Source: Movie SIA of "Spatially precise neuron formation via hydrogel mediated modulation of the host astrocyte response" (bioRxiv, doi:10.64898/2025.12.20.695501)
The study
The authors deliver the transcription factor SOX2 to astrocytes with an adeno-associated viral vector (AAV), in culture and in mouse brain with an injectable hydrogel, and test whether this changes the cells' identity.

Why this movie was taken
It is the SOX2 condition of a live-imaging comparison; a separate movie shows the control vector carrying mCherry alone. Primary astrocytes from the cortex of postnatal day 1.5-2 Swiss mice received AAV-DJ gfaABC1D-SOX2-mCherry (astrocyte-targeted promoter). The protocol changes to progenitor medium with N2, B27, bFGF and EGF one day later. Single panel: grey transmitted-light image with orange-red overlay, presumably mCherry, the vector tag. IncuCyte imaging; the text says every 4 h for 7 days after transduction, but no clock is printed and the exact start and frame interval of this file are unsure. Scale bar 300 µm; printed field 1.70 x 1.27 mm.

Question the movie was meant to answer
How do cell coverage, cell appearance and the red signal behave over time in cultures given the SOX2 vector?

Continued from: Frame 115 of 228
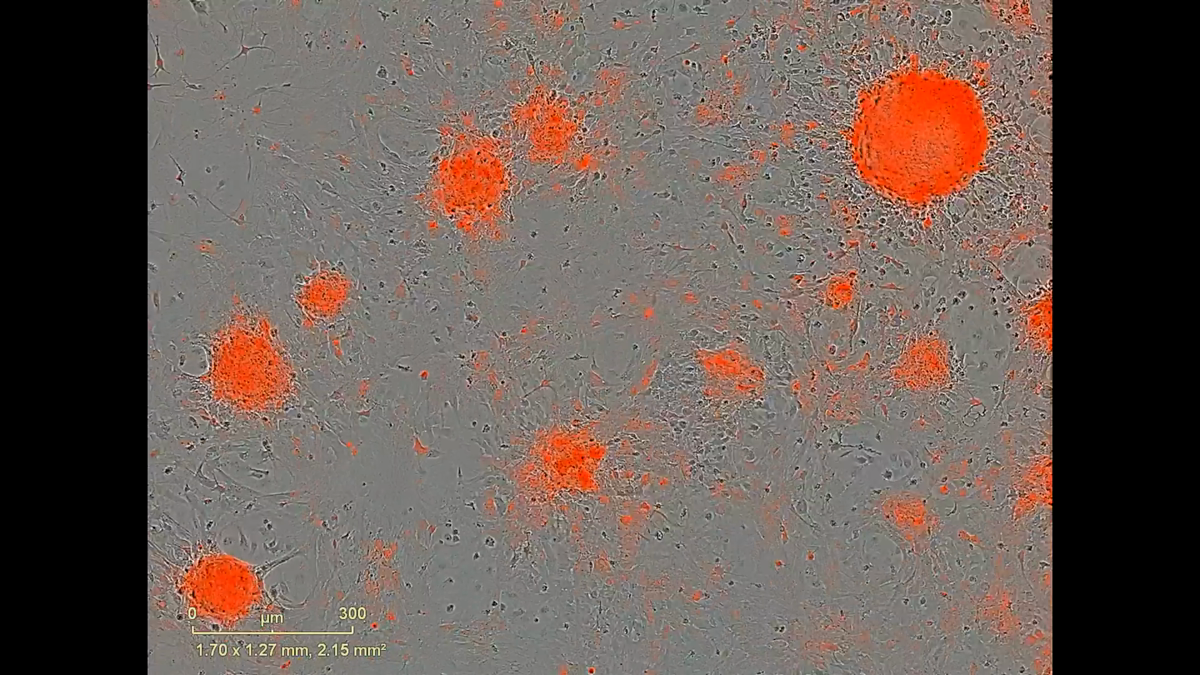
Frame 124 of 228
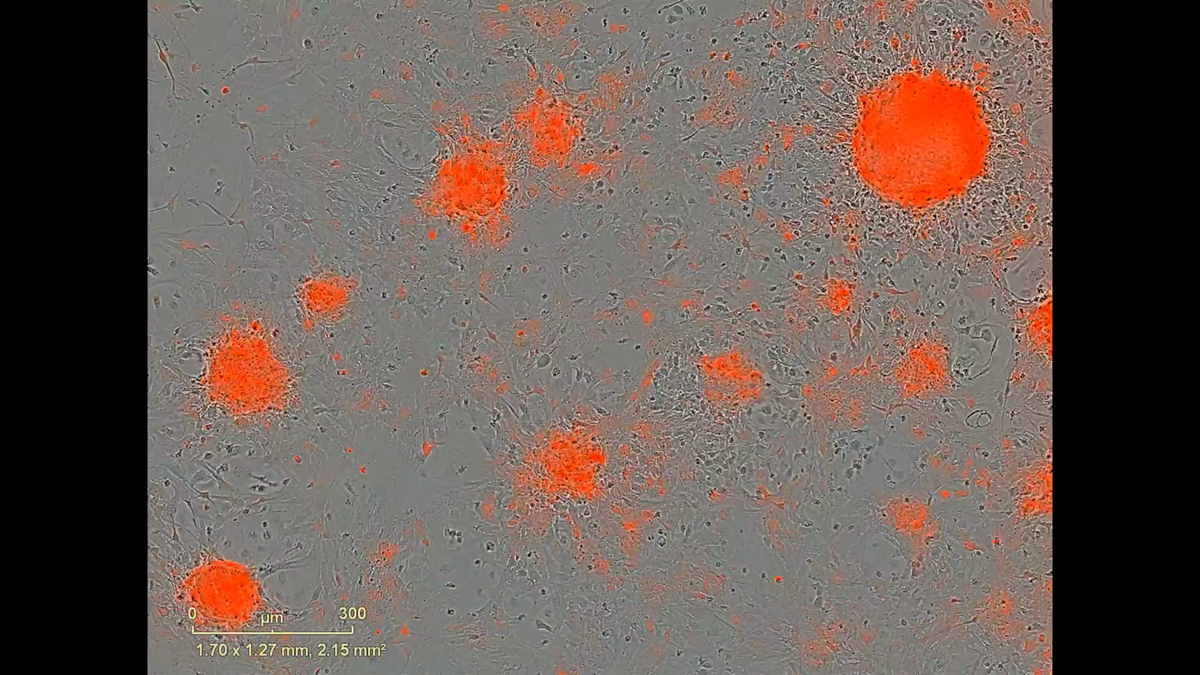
The clusters stay anchored and keep a moving fringe around dense cores. All visible change comes in a single image step. The left member of the upper pair puts out labelled spikes to its left, and elongated labelled cells now trail below the central cluster, consistent with rim cells crawling out, though inward traffic could look alike. In the far-left pair, the rounded area on the larger cluster's left flank shrinks slightly more and loses some of its crisp border but does not close, as a retracting flat cell or a draining space would; the cluster's own outline rounds a little.

The largest cluster remains about 255 µm wide, but its rim becomes knobbly and a small labelled bud below it vanishes, so cells there are probably rearranging, leaving or being reabsorbed.

In the bare area beside the right-hand patch, thin curved outlines appear. They may be edges of very flat, spreading cells, but lifted matrix or debris is possible. At upper left, a branched cell is no longer recognisable, again showing rapid remodelling or movement.

mCherry shows no clear overall rise, which fits levelling expression, but does not prove it.

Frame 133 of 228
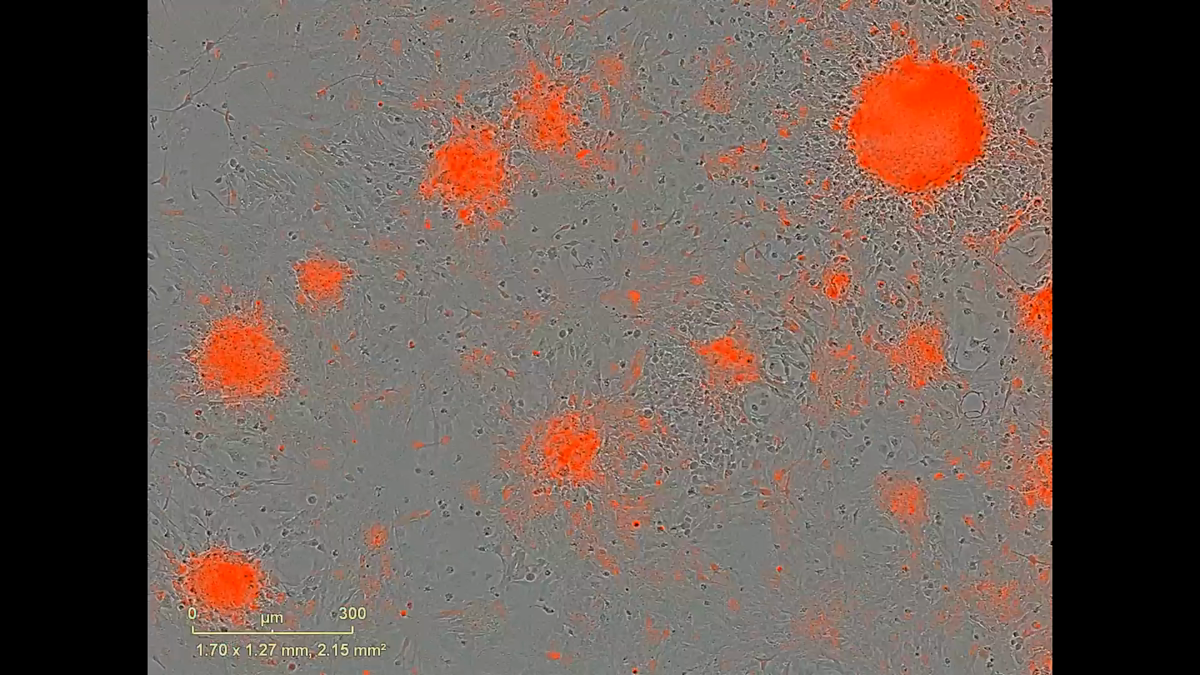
The clusters keep exchanging compaction for spreading, and rim loosening now reaches the bottom-left cluster, which had kept one of the smoothest outlines. Over two image steps it first widens sideways, then becomes ragged, with a labelled fringe around a dense core, probably as rim cells gain traction. Meanwhile, the central cluster's irregular core rounds up within its halo of flat cells, and the patch right of centre contracts into a smaller, pointed mass, so loosening remains locally reversible.

The largest cluster stays about 255 µm wide while small rim buds appear and shrink, suggesting continued surface rearrangement without net growth. Below it, labelled cells form a more continuous oblique strand, perhaps by aligning along shared tension or a migration path.

The streaked sheet of flat, elongated cells beside the upper pair becomes broader and denser toward upper left, its cells lying roughly parallel, as in a collective advance. Ahead of it, in the remaining open ground, cells extend thin branched processes that reach roughly 200 µm in total. This resembles glial or neuron-like morphology, but shape cannot establish identity. The curved outlines beside the right-hand patch change at each step, so a flat cell and lifted material both remain possible. mCherry shows no clear overall rise.

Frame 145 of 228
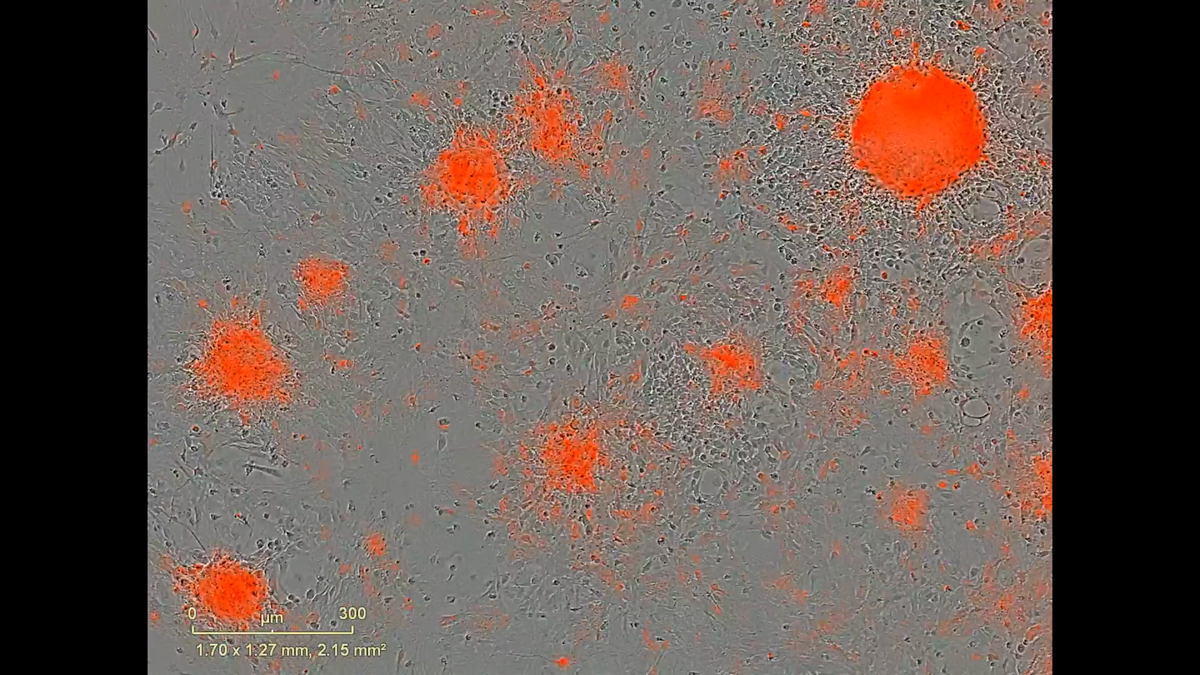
The clusters continue to give up cells or flatten at their rims, while very flat cells probably claim the ground between them. Over two image steps, the small oval cluster below the largest one becomes ragged, then spreads into a loose labelled patch, and the central cluster's recently rounded core turns irregular again, so that compaction was brief. The larger far-left cluster becomes spiky and roughly triangular, as if pulled at a few anchored corners. Traction probably outweighs cohesion at these sites, although the largest cluster remains about 250 µm wide. The streaked sheet at upper left takes up more of the open ground.

Beside the right-hand patch, the curved outlines now enclose a broad, smooth area, and similar rounded areas appear below the largest cluster. Their persistence and number favour thin, spread cells over debris, though lifted matrix or fluid-filled blisters remain possible.

The oblique labelled strand below the largest cluster becomes looser and broader but persists along the same line, as cells sharing a path or a line of tension would. Small cells look denser around it, but sharper focus prevents reading this as proliferation. mCherry shows no clear overall rise.

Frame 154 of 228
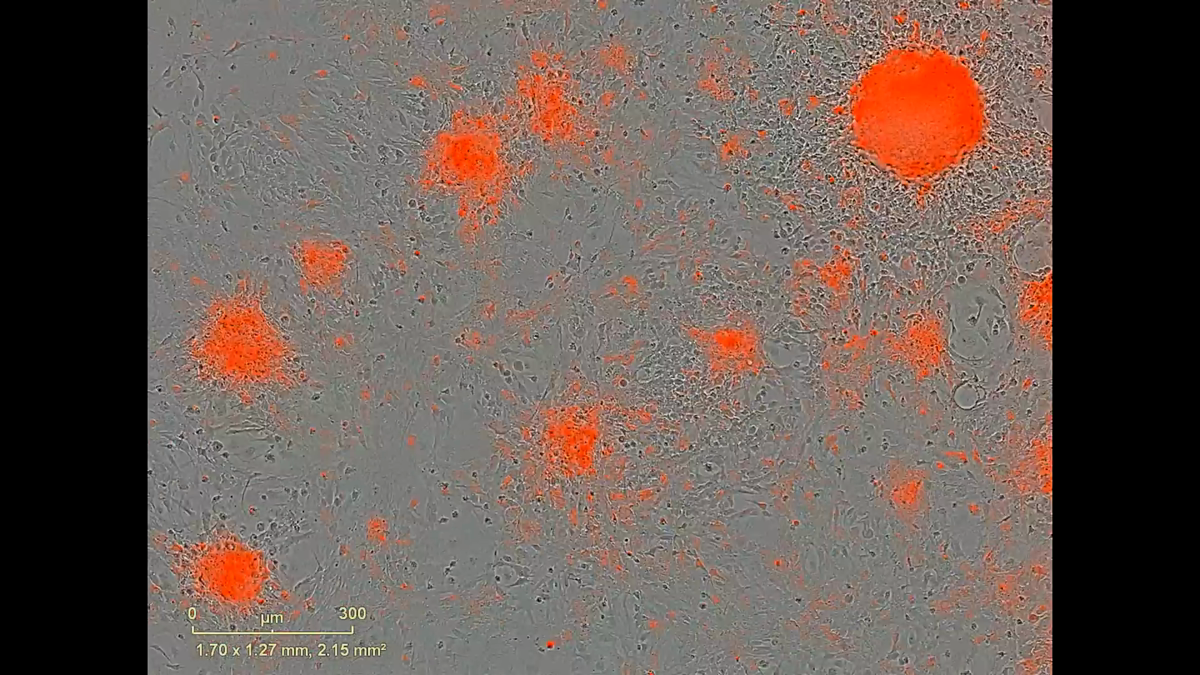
The clusters now rearrange between a dense core and a loose skirt, rather than simply dispersing. In a single image step, the left member of the upper pair concentrates its label in a rounder core while labelled cells still trail below it, and the patch right of centre gains a compact centre with a ragged fringe. Cohesive inner cells probably contract while rim cells remain anchored. The bottom-left cluster's body also rounds up, whereas the larger far-left one stays triangular and spiky. The largest cluster holds at about 250 µm.

Beside the right-hand patch, the broad smooth area acquires a sharper, lobed, folded boundary, and the small oval below it rounds into a ring about 50 µm across. Such rounding makes thin spread cells less likely than the last note suggested; fluid-filled blisters, swollen cells or lifted matrix now fit at least as well.

The crowded unlabelled cells left of the patch become less distinct, through spreading or focus. mCherry shows no clear overall rise.

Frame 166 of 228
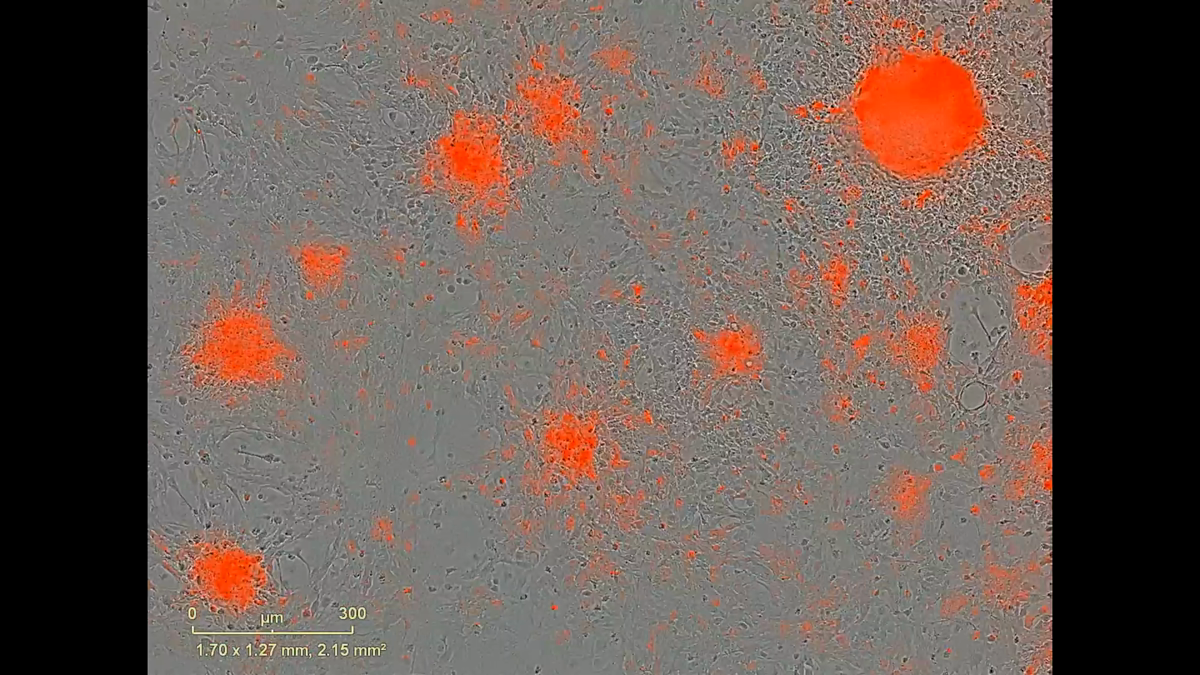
The largest cluster now sheds or exchanges labelled cells with its surroundings while its own width slips only slightly, to about 245 µm. Over two image steps, mCherry-positive cells appear beside its left rim, then line up into a chain reaching roughly 100 µm out. The labelled bud below separates from the rim and remains as an elongated clump. The bud's separation favours exit, whereas the chain could carry cells either way, perhaps crawling along one another.

Small, weakly labelled cells remain crowded around this cluster. Proliferation in bFGF and EGF could contribute, but no division is resolved. Elsewhere the core-skirt balance still shifts: the patch right of centre loses its pointed shape and becomes ragged, so its compact centre was again temporary. Two small refractile bodies appear on it.

The lobed area loses its internal folds while small cells inside it change, ending with one long, thin cell or process. The ring persists and a larger rounded area sharpens near the right edge. Fluid-filled blisters or lifted matrix still fit, but so do clearings bordered by packed cells.

mCherry is level in the cluster cores but spreads over slightly more of the ground between them, even though the image is softer. Labelled cells leaving clusters or new expression in scattered cells could both do this.

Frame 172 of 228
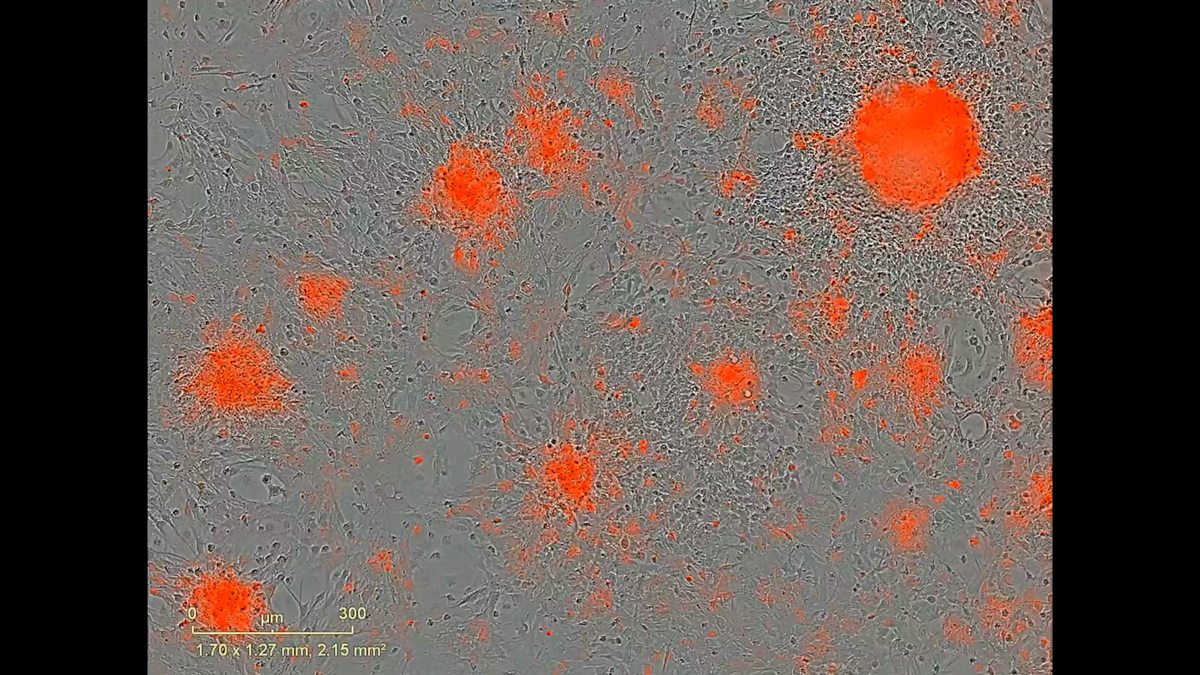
The largest cluster keeps a cohesive core while cells rearrange at its rim. In the interval's single image step it measures about 240 µm, a small decrease that sharper focus contributes to but that continues a slow narrowing over the previous images, so gradual compaction or cell loss is plausible. Small knobs of cells roughen its edge. The labelled chain on its left stays attached and ends in a small hook, and the clump below now trails toward the rim, so the earlier case for one-way exit weakens. The central cluster draws its label into a denser, pointed core within a labelled skirt, whereas the larger far-left cluster broadens at its base.

The lobed area loses its thin cell and now holds curved folds around a small dense body. Smooth, rounded areas also stand out beside the chain, near the patch right of centre and at far left. Very flat cells regain plausibility, though blisters remain possible. The two small refractile bodies on that patch persist, so they could be dying or swollen cells more readily than dividing ones.

Crowding around the largest cluster looks denser, but sharper contrast prevents reading it as proliferation. mCherry stays level in the cores while more of the ground between clusters is labelled.

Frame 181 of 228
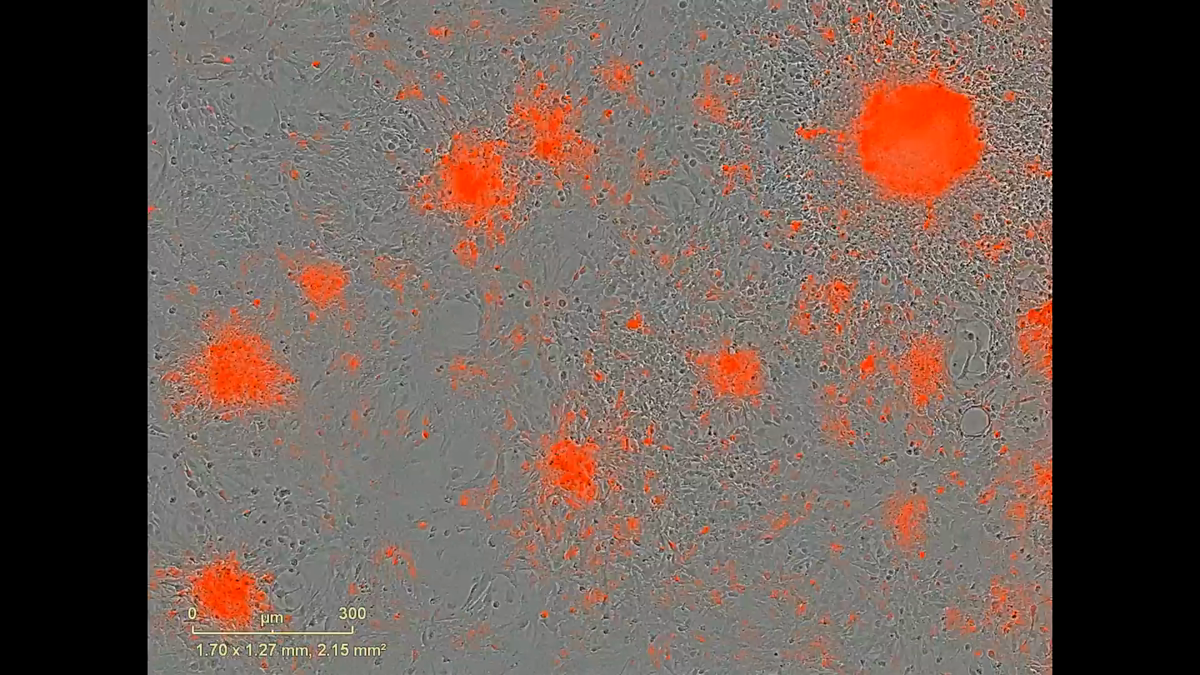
The largest cluster keeps its labelled cells tethered rather than releasing them. Over two image steps, the clump below it becomes joined to the rim by a thin stalk that then persists, and the left-hand chain first shortens, then straightens and thins. Adhesive cells under tension would behave this way; net export from this cluster now looks less likely than exchange or anchorage. The body stays about 235-240 µm wide but its lower edge draws up, perhaps by compaction, though softer focus could contribute.

Smaller clusters keep shifting: the central one exchanges its point for a blocky core, while the patch below the largest cluster loosens into two parts. Of the two refractile bodies on the patch right of centre, the lower one shrinks and disappears without resolved daughters, while the upper one stays in place. Persistence over several images fits a dying or swollen cell better than division.

In the lobed area, folds vanish and then return. This suggests a flexible sheet, perhaps over fluid, but a ruffling flat cell or elongated cells crawling across it still fit. Crowded cells look less distinct, probably through focus. Cluster cores look more uniformly bright, but near saturation this does not establish rising mCherry. Between clusters, labelled cells occupy more of the ground despite the softer image, so the labelled population is probably still spreading or switching on expression.

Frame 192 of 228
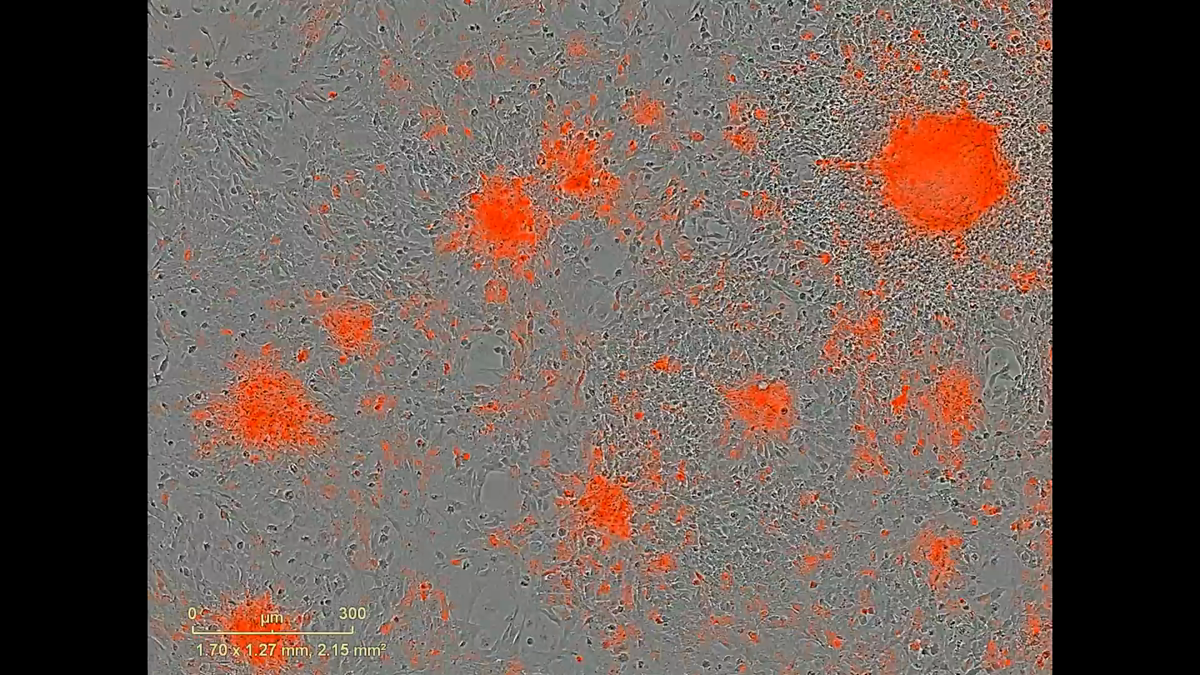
The largest cluster remains a cohesive mass under tension from anchored rim cells. In the interval's single image step, its smooth outline becomes angular, with short labelled projections at several corners, and the left-hand chain persists as a thin, beaded line. The stalk below becomes a short string of labelled cells still touching the rim, which again favours tethering over export. The body stays about 238 µm wide although sharper focus now reveals its surface cells, so the earlier narrowing was not a focus effect and has not been undone.

The patch right of centre draws out to a point and still carries its refractile body, now larger and brighter, as a swelling or dying cell would be. The far-left cluster spreads a broader labelled skirt, while the loosened patch below the largest cluster becomes one angular network.

The ring beside the lobed area is no longer recognisable, as expected of a collapsing blister or a lifting cell. Several smooth, rounded areas now have clearer borders elsewhere, still compatible with flat cells or blisters. mCherry shows no clear overall rise.

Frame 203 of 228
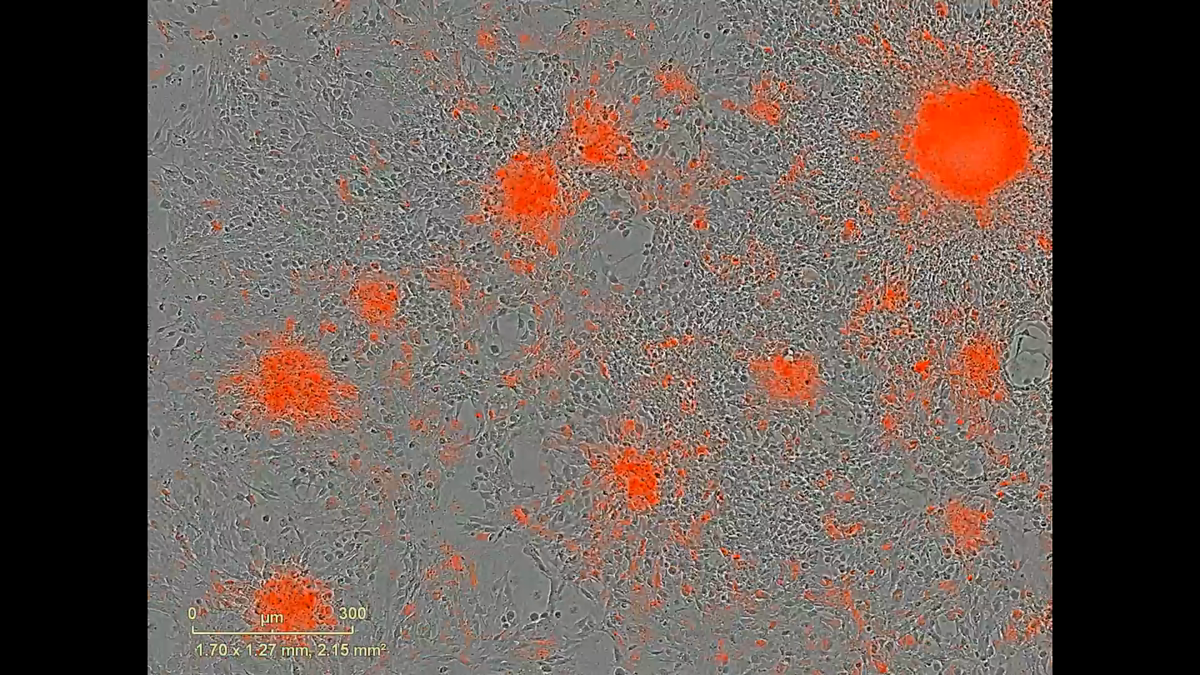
The largest cluster stays cohesive and narrows while its cellular tethers rearrange. Over two image steps its corners give way to an evenly scalloped rim. The left-hand chain opens a gap at the rim and remains as a separate labelled clump, probably because a contact failed under tension or linking cells moved away, although a thin or dim link could persist. The lower tether survives as a short wedge. Width falls to about 230 µm, in line with the gradual narrowing of earlier images, so slow compaction or loss of cells is likely.

The packed small cells below this cluster begin to line up in rows pointing toward its rim, as tension or crawling along one another would produce.

Elsewhere, the patch right of centre loses its point and becomes blocky, still bearing refractile material, while the left member of the upper pair gains a labelled tail below.

Small unlabelled cells look more continuously packed across the middle, consistent with proliferation or spreading, though sharper contrast contributes. They border smooth areas that may be clearings or very flat cells. The lobed area beside the right-hand patch, now close to the field edge through drift, shows inner lines and then a thick, sharp border; a blister, a lifted sheet or a clearing crossed by elongated cells all fit. mCherry shows no clear overall rise.

